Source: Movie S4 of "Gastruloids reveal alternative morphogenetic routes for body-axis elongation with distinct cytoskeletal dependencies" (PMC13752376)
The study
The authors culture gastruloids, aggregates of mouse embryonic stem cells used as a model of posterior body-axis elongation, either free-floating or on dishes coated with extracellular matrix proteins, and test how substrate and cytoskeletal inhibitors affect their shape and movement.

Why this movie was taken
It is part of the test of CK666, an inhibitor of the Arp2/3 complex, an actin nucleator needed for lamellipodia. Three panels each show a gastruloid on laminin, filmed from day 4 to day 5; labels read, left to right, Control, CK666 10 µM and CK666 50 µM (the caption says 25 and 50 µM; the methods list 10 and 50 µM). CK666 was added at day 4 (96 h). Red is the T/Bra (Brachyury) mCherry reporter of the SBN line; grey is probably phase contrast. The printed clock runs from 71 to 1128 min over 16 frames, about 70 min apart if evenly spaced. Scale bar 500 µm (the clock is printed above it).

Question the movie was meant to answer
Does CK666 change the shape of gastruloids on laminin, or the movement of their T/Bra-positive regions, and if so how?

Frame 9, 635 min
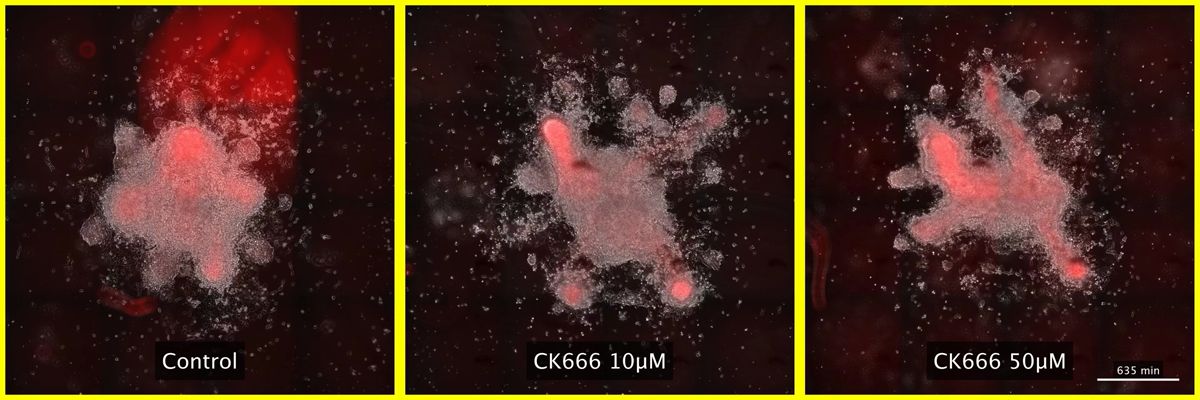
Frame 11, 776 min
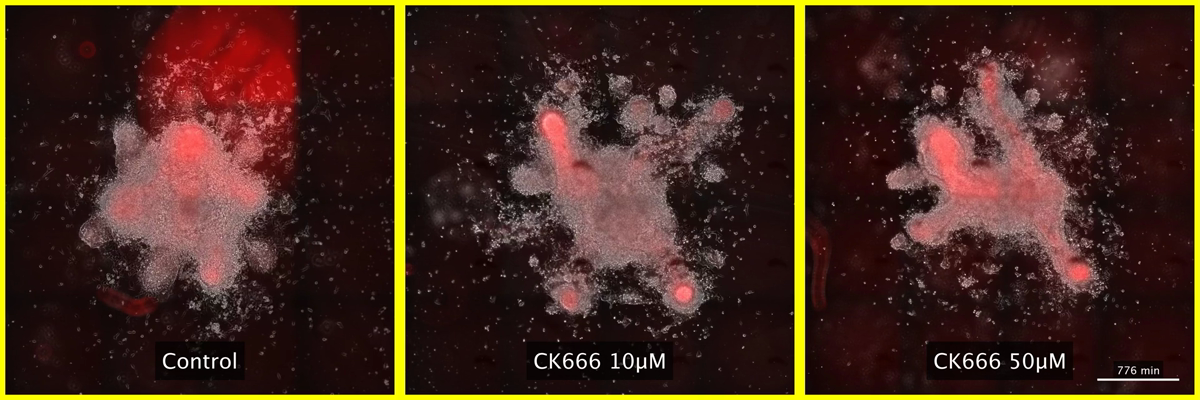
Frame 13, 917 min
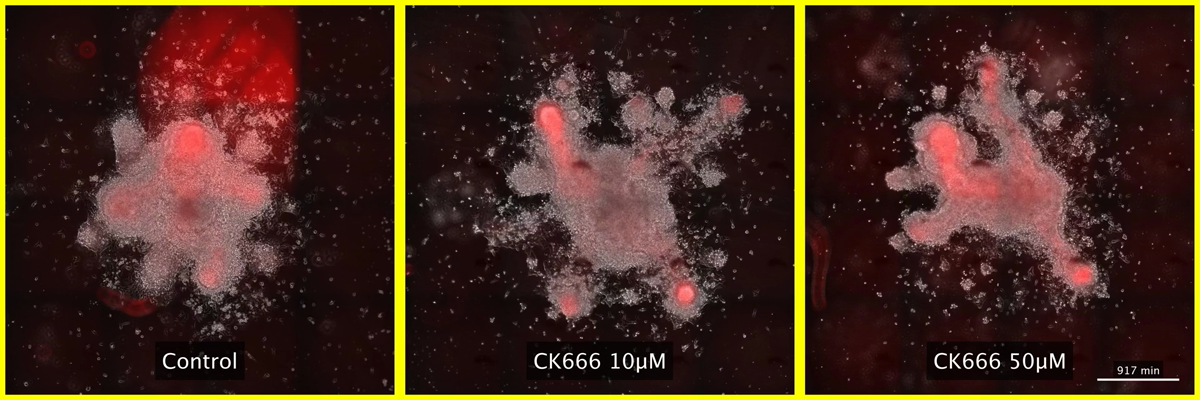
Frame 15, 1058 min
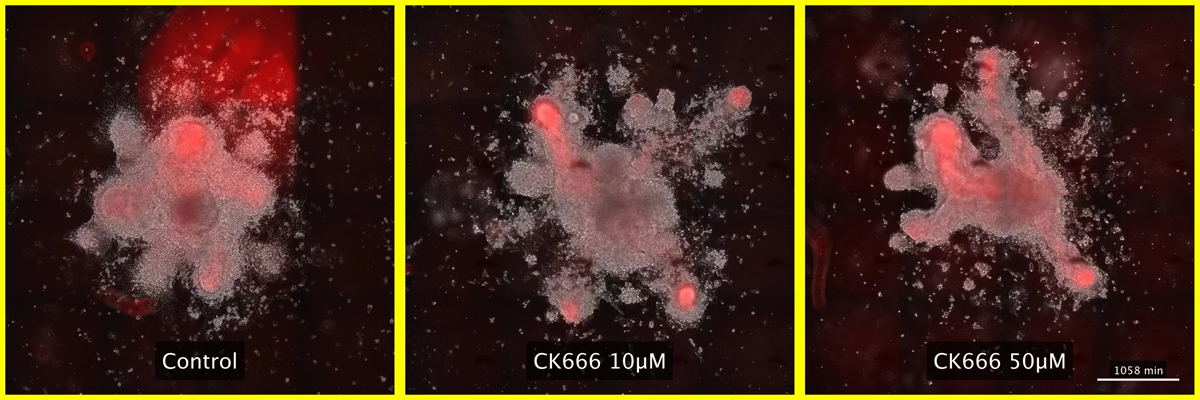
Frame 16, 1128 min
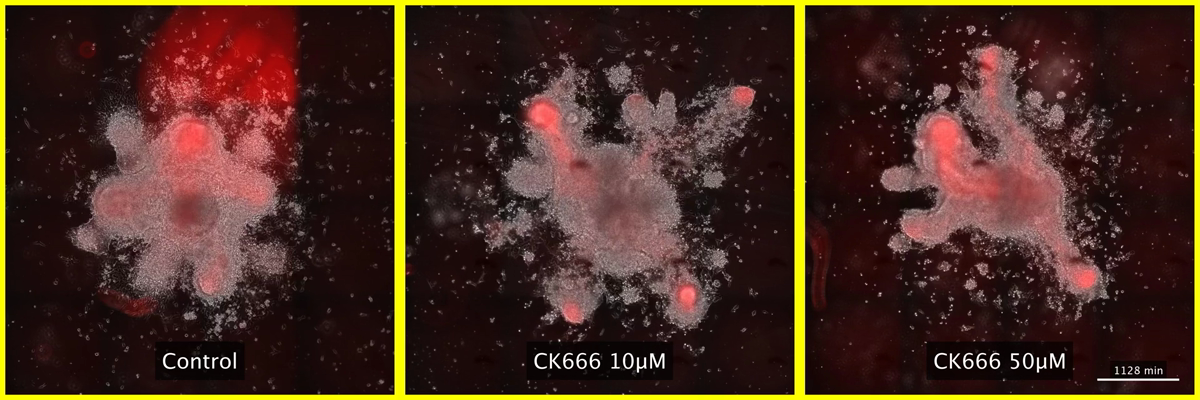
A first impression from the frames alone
A T/Bra cap keeps a steady pace and brightens while the tissue behind it becomes loose. Seen: the finger starts as a dim continuous T/Bra streak. T/Bra then concentrates in a rounded, brightening cap that advances at roughly 25 µm per hour, while the shaft becomes granular and T/Bra-poor. The pace does not fall as the shaft loosens. Inference: the cap may crawl as a cohesive cluster, shedding cells or leaving cells that lose T/Bra, rather than being pushed by the core. This happens in CK666, so it may not need full Arp2/3 activity. Coherent tissue outside the focal plane could still push.

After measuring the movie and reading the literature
Bright T/Bra tip advances steadily along one finger
In one finger of one drug-treated mouse stem-cell aggregate, a faint streak of Brachyury-positive cells became a compact, brightening tip that kept moving outward at about 27 micrometres per hour, but the tissue behind it did not measurably fall apart and what drives the tip was not tested.

Two things the original argument needs did not hold or could not be tested. The shaft does not measurably loosen, and no data here show what drives the tip.

The finger is the upper-right one in the CK666 10 µM panel, one finger of one gastruloid. It starts as a dim T/Bra streak among already granular cells and ends as a bright round tip on a pale shaft.

Seen: from frame 8 to 16 the tip advances at 27.0 +/- 0.5 µm/h. Before that, the pace depends on how the front is defined: 27 by half maximum, about 20 by a fixed threshold. Either way it does not slow. The streak compacts until about frame 8; then its area stays near 11,000 µm2 while its red rises 2.8-fold. Tile shading explains at most about 1.3-fold. T/Bra meanwhile falls in the shaft. A thicker tip, more cells, focus and higher expression cannot be told apart.

Not seen: loosening. Dark gaps behind the cap stay at 0-2% from frame 2, and at the base at or below 10% without a steady rise. The shaft looks grainier partly because contrast changes across the field. A modest early change at the base remains possible.

Late in the movie the shaft moves at 0-3 µm/h at its root, 8-18 through its length and 24 near the tip. This disfavours a core pushing a rod, but fits equally a crawling tip or a shaft that extends along its length. The gradient is clear in one of three time blocks; earlier blocks are weak or uneven. Neither of two membrane-labelled streams shows the same full gradient; one shows a slow root late.

The combination does not repeat in the one other movie with T/Bra, where a finger's T/Bra dims. Brightening alone is common but not universal: clear in 3 of 4 tips at 10 µM, 2 of 3 at 50 µM, with one 50 µM tip and one control tip dimming. The other 10 µM tips are slower, at 12-16 µm/h.

The paper already reports T/Bra poles migrating outward as collectives, faster tips under CK666, and a need for focal-adhesion activity. SI Fig. S9 and the main figures were not seen as images. Bra-positive cells losing Bra as they leave a colony is also known. What remains is one timed example. I call it a new case of a known kind, with about 12% for a tip truly independent of its stalk.

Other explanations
1. Distributed growth, division or extension of the shaft carries the tip: predicts the same gradient and was not separated from crawling. The paper reports no significant oriented intercalation and, under CK666, divisions aligned with the axis. About 25%, and may act together with crawling.
2. Push from the core: late root 0-3 µm/h is against it; weak early flow and unseen depth leave it open. About 5-10%.
3. Shading, focus or display makes the brightening: shading gives at most about 1.3-fold against 2.8-fold, so not shading alone; focus or thickening could explain part and was not tested. The frame 6-7 dip may be partly a tile seam.
4. Outward wave of T/Bra expression without cell motion: by eye in the kymograph the grey edge advances with the red, and distal texture moves outward late. About 5%.
5. Real loosening without effect on pace: the gap test gives no progressive change.
6. Cells left behind versus cells losing T/Bra: not separable here. Finger red roughly doubles (41k -> 81k, a check, not shading-corrected), so gathering of a fixed pool alone looks insufficient.

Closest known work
Nearest: PMC13752376 (source; opened). Same movie, T/Bra tips migrating outward as collectives, and tip speed raised by CK666. Left as new: the time course of one tip (pace, compaction then brightening, shaft red loss) and a tentative late velocity gradient.
PMC4171571 (opened, keyword passages): differentiating mouse ES cells express Bra, migrate, and reduce Bra as they leave the colony; maximum average instant velocity about 60 µm/h; dispersed cells, no cohesive cap.
Not opened, abstracts only: PMC5702072 (T/Bra localises to one end of free-floating gastruloids, which elongate), PMC10866519 (free-floating elongation modelled by crawling plus differential adhesion), PMC9033300 (collective movement, endoderm, free-floating).

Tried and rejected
Gap fraction as loosening test: no progressive rise; it does read higher at the base than in the core, but no known loosening event was available to calibrate it. Local contrast: rejected, confounded by focus. Shading as sole cause of brightening: rejected. Second front tracker clipped this finger at 110 px, so its 9.9 µm/h late speed is invalid. Tip trackers for the control and some 50 µM tips jumped between objects or failed (control top tip), so no control-versus-CK666 speed comparison is made. Other 10 µM tips move at 12-16 µm/h, so about 27 µm/h is not typical of this gastruloid. S3 early flow near flat, distal S3 and S2 peaks weak. Searches gave no closer paper, in titles and abstracts only.

